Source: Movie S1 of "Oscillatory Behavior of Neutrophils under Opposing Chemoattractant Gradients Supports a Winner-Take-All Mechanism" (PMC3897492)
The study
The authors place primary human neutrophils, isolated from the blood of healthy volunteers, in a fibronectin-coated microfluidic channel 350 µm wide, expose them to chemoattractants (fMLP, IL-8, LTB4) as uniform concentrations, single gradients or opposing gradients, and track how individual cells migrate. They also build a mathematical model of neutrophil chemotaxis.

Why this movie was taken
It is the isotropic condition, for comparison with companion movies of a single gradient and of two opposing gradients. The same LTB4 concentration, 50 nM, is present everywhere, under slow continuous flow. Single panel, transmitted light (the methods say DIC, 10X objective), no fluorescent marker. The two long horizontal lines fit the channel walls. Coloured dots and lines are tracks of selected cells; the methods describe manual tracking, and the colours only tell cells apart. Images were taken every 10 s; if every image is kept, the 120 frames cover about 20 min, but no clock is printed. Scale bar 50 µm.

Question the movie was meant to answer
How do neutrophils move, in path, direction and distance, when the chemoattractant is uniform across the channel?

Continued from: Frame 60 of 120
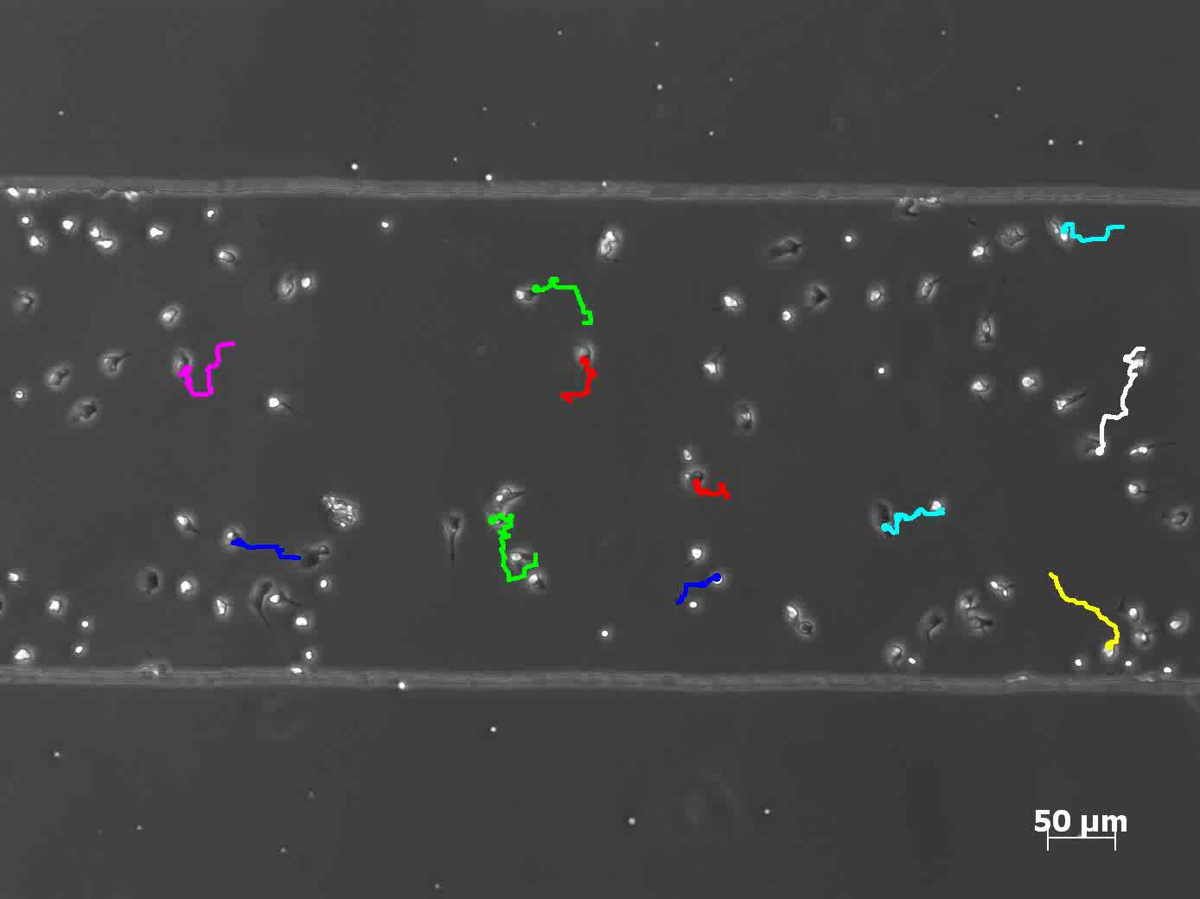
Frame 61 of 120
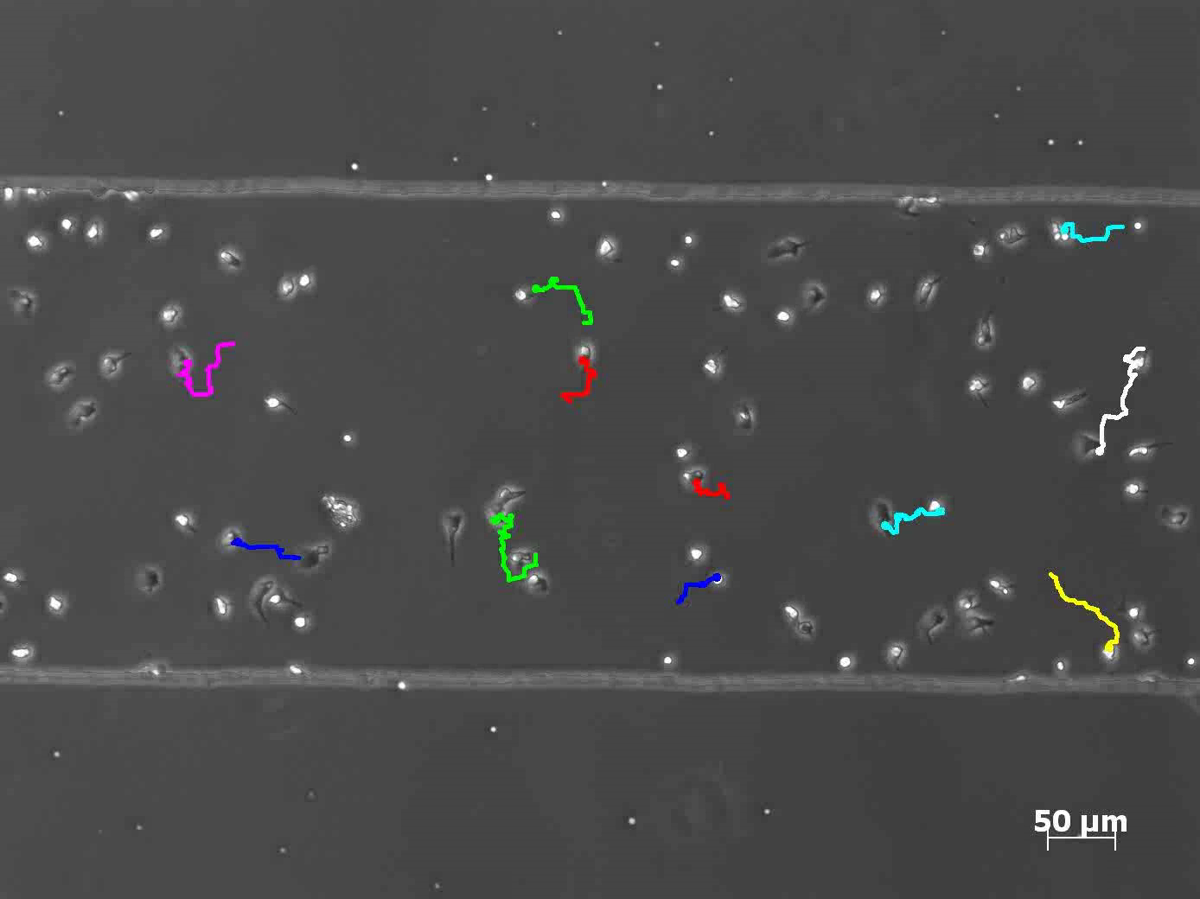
The attached neutrophils stay active but gain almost no ground in this single step (about 10 s if every image was kept), again with no shared turn or contraction. The U-turning tracked cell edges back up its channel-crossing course by perhaps 3–4 µm, so its earlier near-stop was probably a pause rather than loss of motility. Tailed cells keep their shape and place.

The upper mid-channel tracked cell is now a single compact body at its former left edge, with almost no flat area left. It has therefore gone from flat to compact within about half a minute, probably by myosin-driven retraction.

In the upper-left pair, the cells edge about 2 µm closer and the flattened member looks rounder and brighter. It may be starting to draw in, though one image, itself brighter overall, is too little to call a state switch.

The untracked upper mid-channel cell that looked enlarged is smaller and single-spotted, from a passing body leaving it or from its own rounding. The upper tracked cell near the right keeps two bright lobes of its own; a small third spot beside it is new, so probably a passing body.

Loose bodies again turn over widely, fitting flow without revealing its direction.

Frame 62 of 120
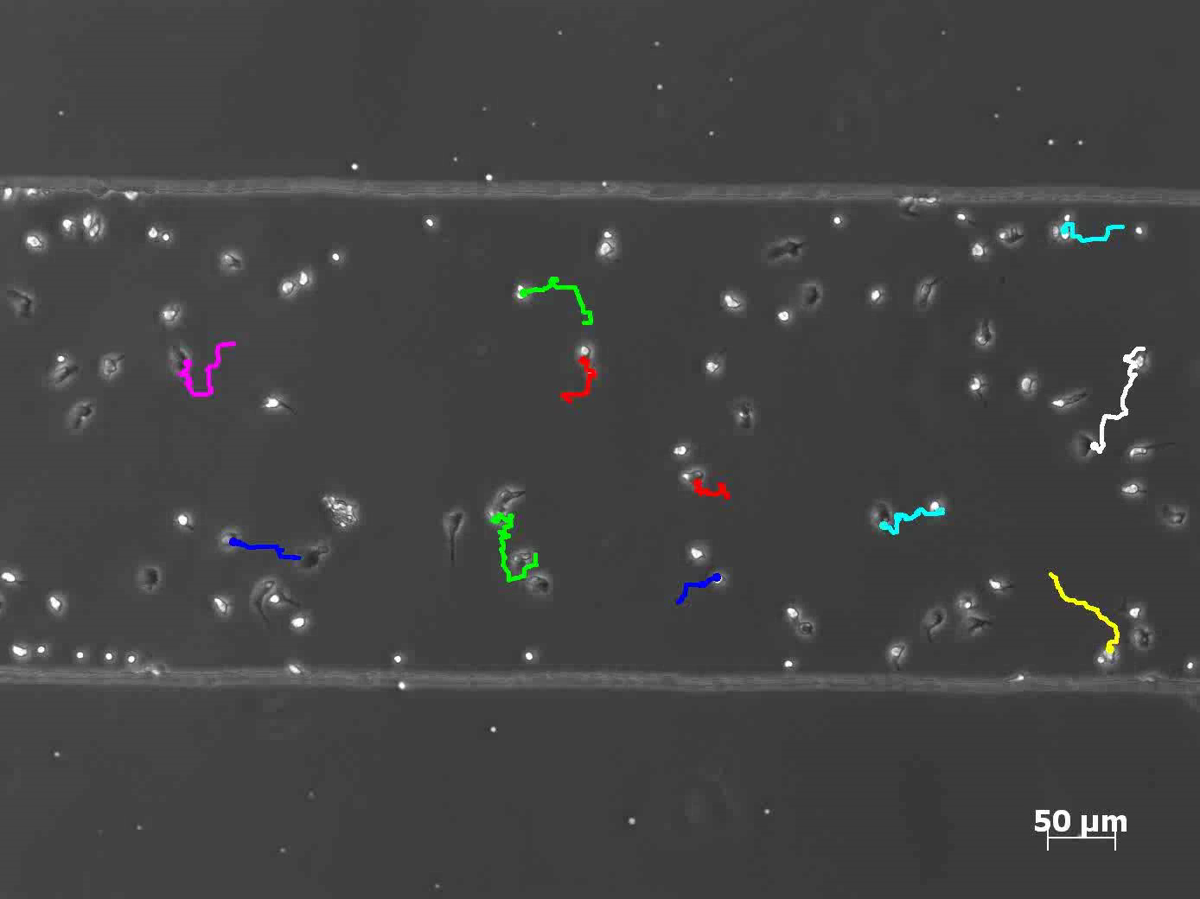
The attached neutrophils gain almost no ground in this single step (about 10 s if every image was kept), and they still show no shared turn or contraction. The upper mid-channel track lengthens by about 9 µm, but the compact, bright cell was already at its new endpoint one image earlier. The track is catching up rather than the cell sprinting, so single-step track lengths, including those I quoted earlier, can misstate crawling speed. The cell stays compact, so its rounding was not a flicker.

Both members of the untracked upper-left pair are compact and now about 13 µm apart. The second cell's drawing-in has lasted into another, dimmer image, making a real contraction more likely.

Loose bodies turn over again, and several now lie in a row along the lower wall, where channel flow is normally slowest. Small spots appear on some resident cells and vanish from another. At the upper tracked cell near the right, the extra spot has changed position while the cell's own two lobes remain, which fits passing bodies.

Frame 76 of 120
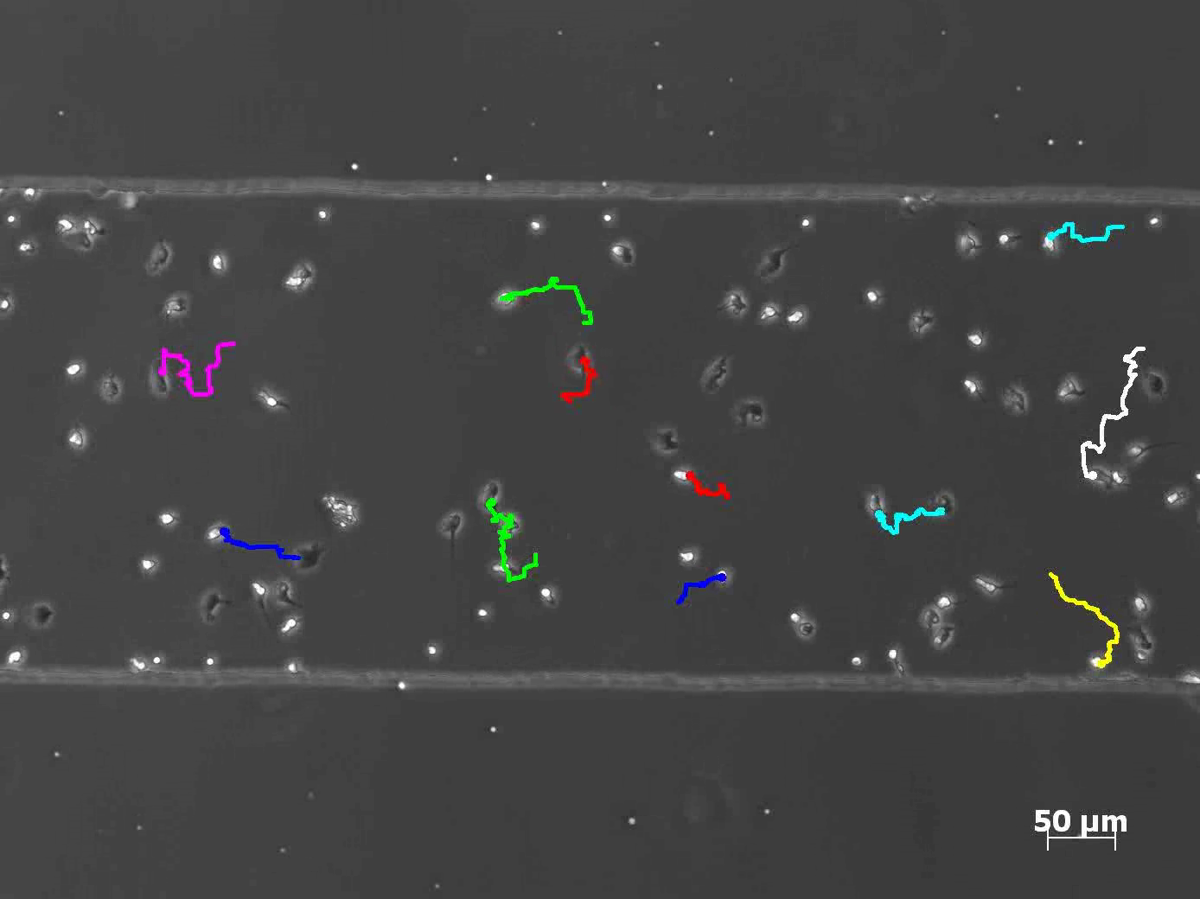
The neutrophils keep self-generating runs, turns and pauses under uniform LTB4. In about 2.3 min, if every image was kept, the tracked cell at left runs up and leftward, then swings back down, a second U-turn. A cell near the right edge steps leftward, then heads about 20 µm toward the lower wall, while the lower-left leftward runner turns upward. Others, including the lower mid-channel cell, almost pause.

Across the channel, headings oppose one another among the tracked cells. Along it, nearly all of them gain some leftward ground, and most now lie left of their starts. Untracked cells do the same: 16 shift more than 3 µm leftward and only three rightward. Debris outside the channel stays fixed, so stage drift is not the cause. The lean therefore belongs to the population rather than to the few cells tracked, and a weak flow bias on polarity is a plausible, untested reason.

Two untracked upper-left neighbours switch oppositely, one flattening, the other rounding up, and hold those states across many images. Passing bodies would not do that, which supports intrinsic switching. Two compact cells nearby, apparently the converging pair, now form one clump, suggesting contact.

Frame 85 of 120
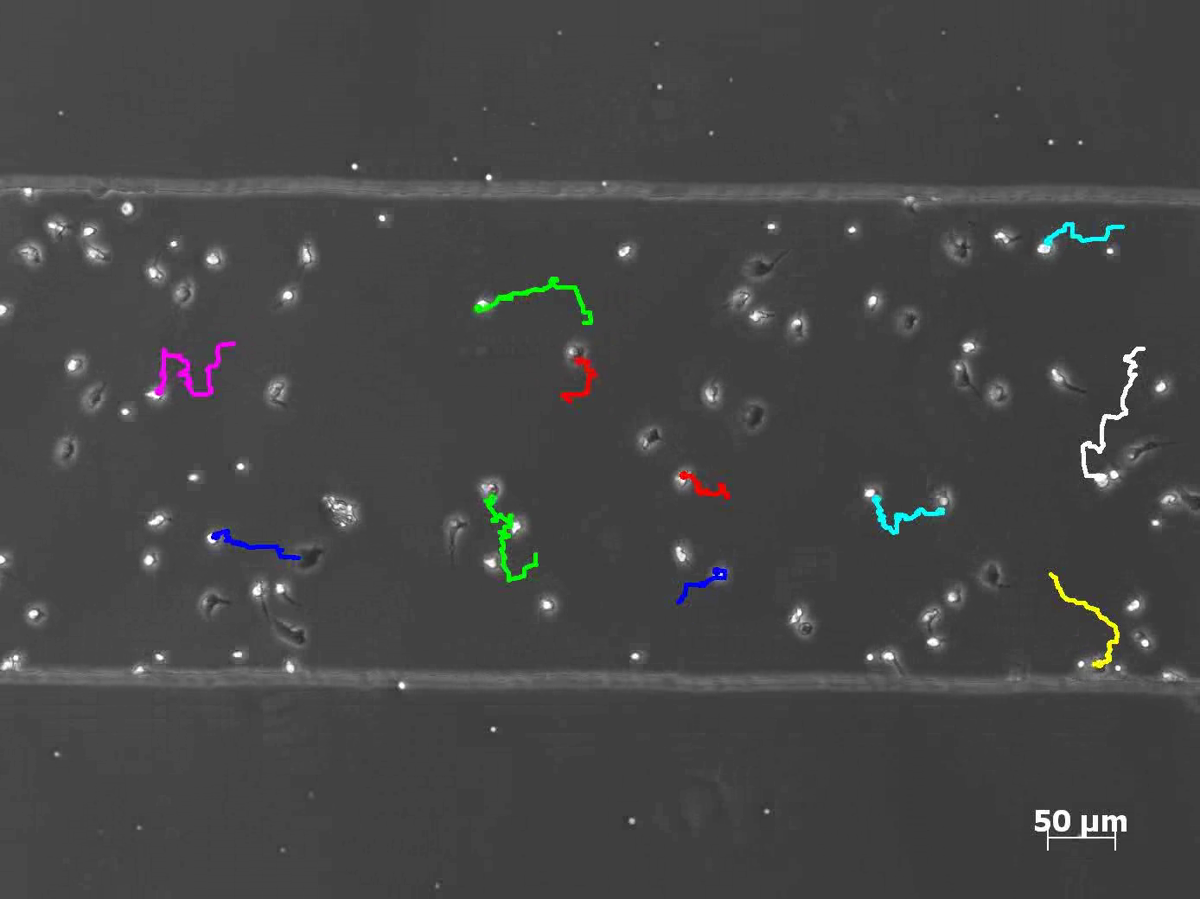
The neutrophils keep crawling independently, and the upper-left clump shows that contact does not bind them together. Over about 1.5 min, if every image was kept, the clump stretches across the channel, resolves into two bodies by roughly mid-interval, and the two then part to about 33 µm. Neutrophils do not divide, so this is probably the converging pair leaving a brief contact. Their opposite exits suggest each cell kept or rebuilt its own front, perhaps helped by contact-induced repolarisation. A tight group near the upper wall also loosens.

Among tracked cells, the upper leftward runner covers about 20 µm, while the twice-turning cell at left continues down roughly 10 µm and goes from flat to compact. Most others nearly pause, and one near the right edge edges rightward. The leftward lean is weaker in this interval: 13 untracked cells shift more than 3 µm left against seven right, too close to separate from chance.

Near the lower wall, an untracked compact cell flattens and elongates almost in place and stays flat, again fitting intrinsic spreading rather than passing bodies.

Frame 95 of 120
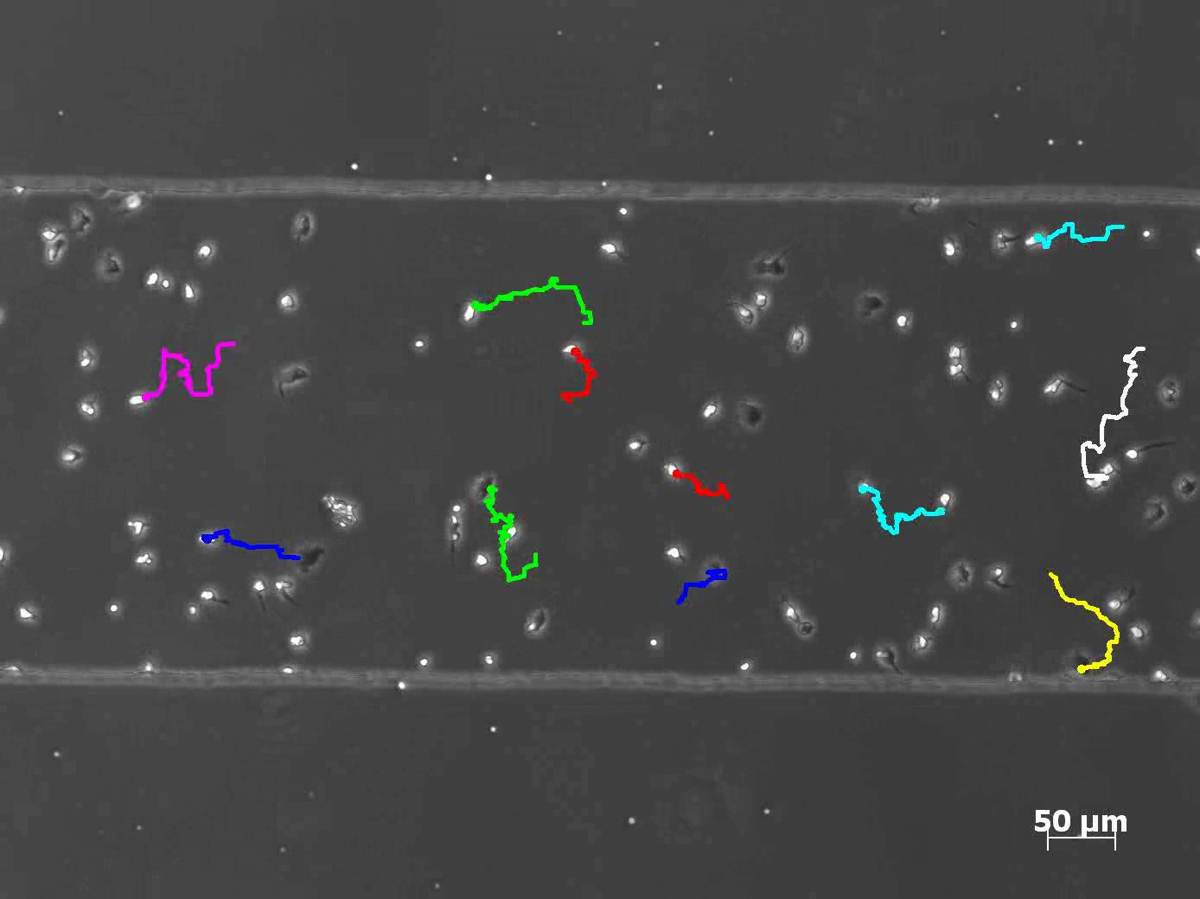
The neutrophils remain motile on individual headings, although the tracked ones lean leftward again. Over about 1.7 min, if every image was kept, most tracked cells edge left by roughly 6–12 µm, including the one that reached the lower wall and now moves along it. The twice-turning cell bends from downward to leftward, while two others creep toward the upper wall. Untracked cells show almost no lean in this interval, 12 shifting more than 3 µm left and 10 right: a flat one at left climbs steadily some 22 µm toward the upper wall, and another at mid-height moves about 13 µm right. Whatever biases the population along the channel is therefore weak enough to disappear over a minute or two.

Spreading also proves reversible: the lower-wall cell that had flattened is still flat at mid-interval, then rounds up and stays compact, while a nearby cell's long process shortens, probably by myosin-driven tail retraction. Upper right of centre, two neighbours exchange compact and flattened forms, again fitting cell-intrinsic control under the same LTB4.

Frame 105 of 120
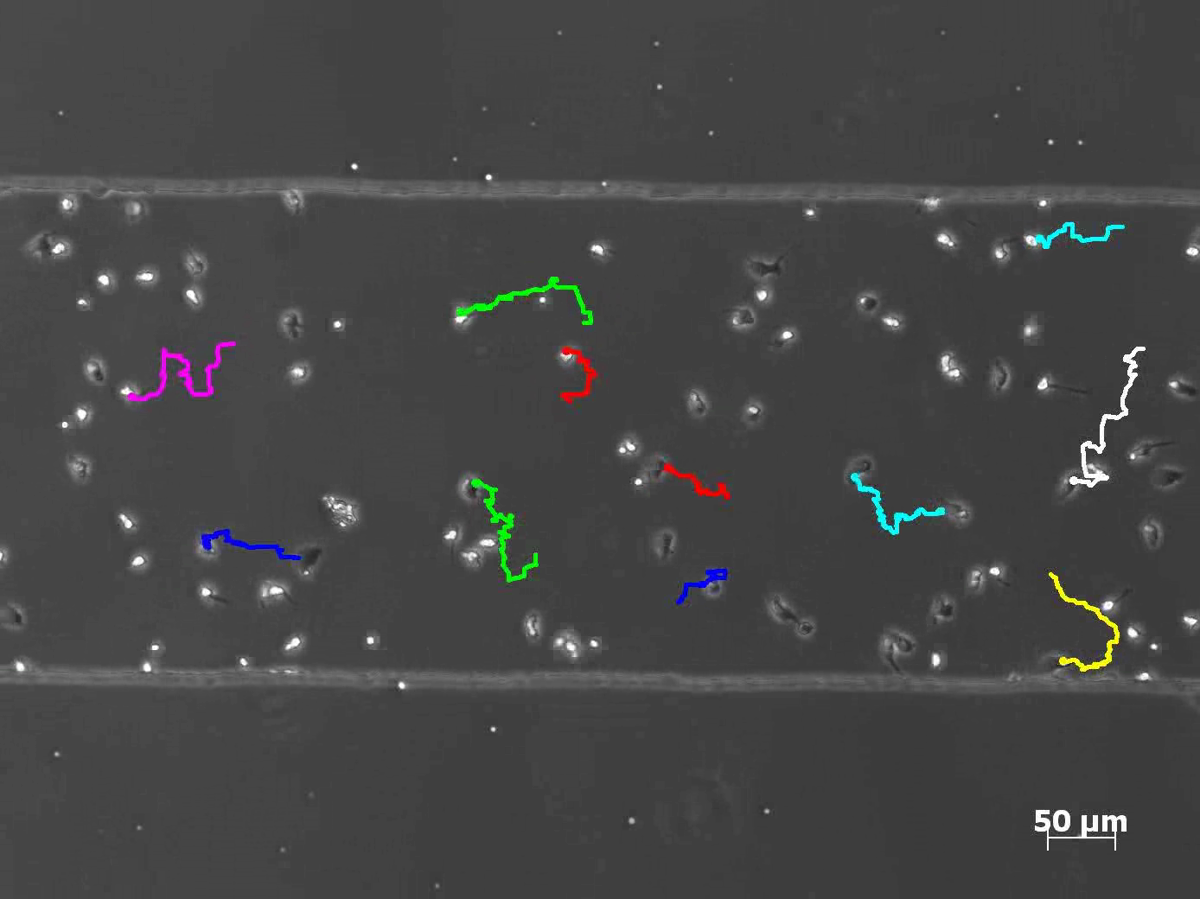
The neutrophils keep crawling, and leftward motion dominates among the tracked cells that move. Over about 1.7 min, if every image was kept, seven gain roughly 6–16 µm leftward, including the one near the right edge and the one along the lower wall, while three or so nearly stall. Untracked cells share the lean, 14 shifting more than 3 µm left against six right, including a tailed cell whose body advances left about 9 µm while its process trails rightward. The lean has thus returned after fading in the previous interval. With LTB4 uniform, a weak flow bias on polarity is a plausible cause, but the flow direction is unknown.

The bias is not obligatory: an untracked flat cell at left climbs steadily about 19 µm to the upper wall, and another near the lower right moves rightward toward a tailed neighbour.

Shape remains individually controlled. An untracked compact cell beside a track's start flattens partway through and stays flat. Near the lower wall, a second compact cell flattens while crawling left into contact with a neighbour.

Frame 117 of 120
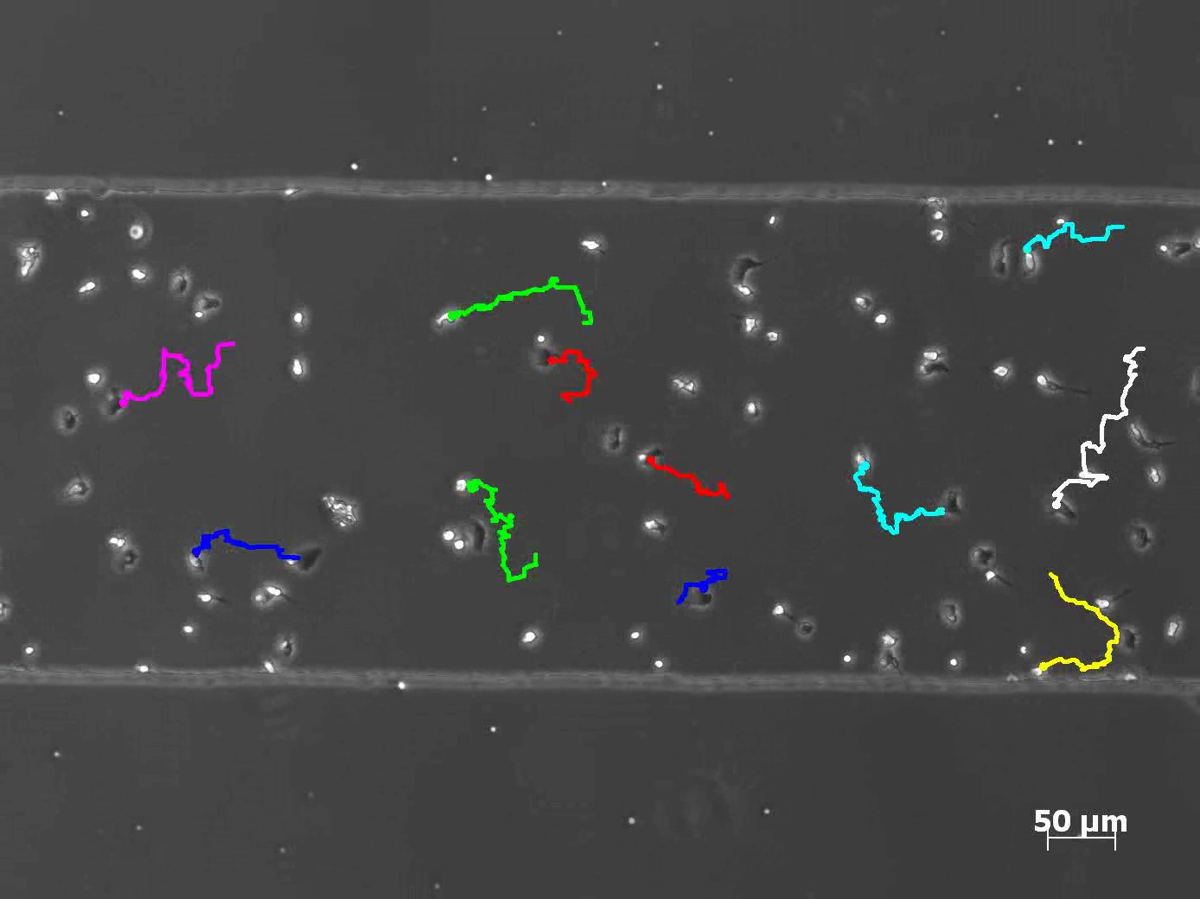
The neutrophils stay in chemokinesis under uniform LTB4, but their headings are not evenly spread: most still lean leftward. Over about 2 min, if every image was kept, most tracked cells gain roughly 5–20 µm leftward. The one near the right edge goes fastest, obliquely toward the lower wall. The lower mid-channel cell has turned back toward its start, while another climbs slightly rightward.

Ten of the 11 tracked cells now lie left of their starts, whereas cross-channel displacements remain mixed. Untracked cells agree, 13 shifting more than 3 µm left and four right in this interval, with nine and 10 moving toward the two walls, so the lean does not come from choosing which cells to track. LTB4 probably sustains motility while weak flow or an unintended gradient along the channel tilts polarity; the unknown flow direction leaves that cause unproven.

An untracked upper mid-channel cell also advances left, trailing a long curved tail, but one at upper left moves about 10 µm rightward while flattening. A nearby flat cell rounds up and stays compact, again suggesting cell-intrinsic switching. Two compact cells lower down converge from about 28 to 15 µm apart; one flattens, possibly after contact.

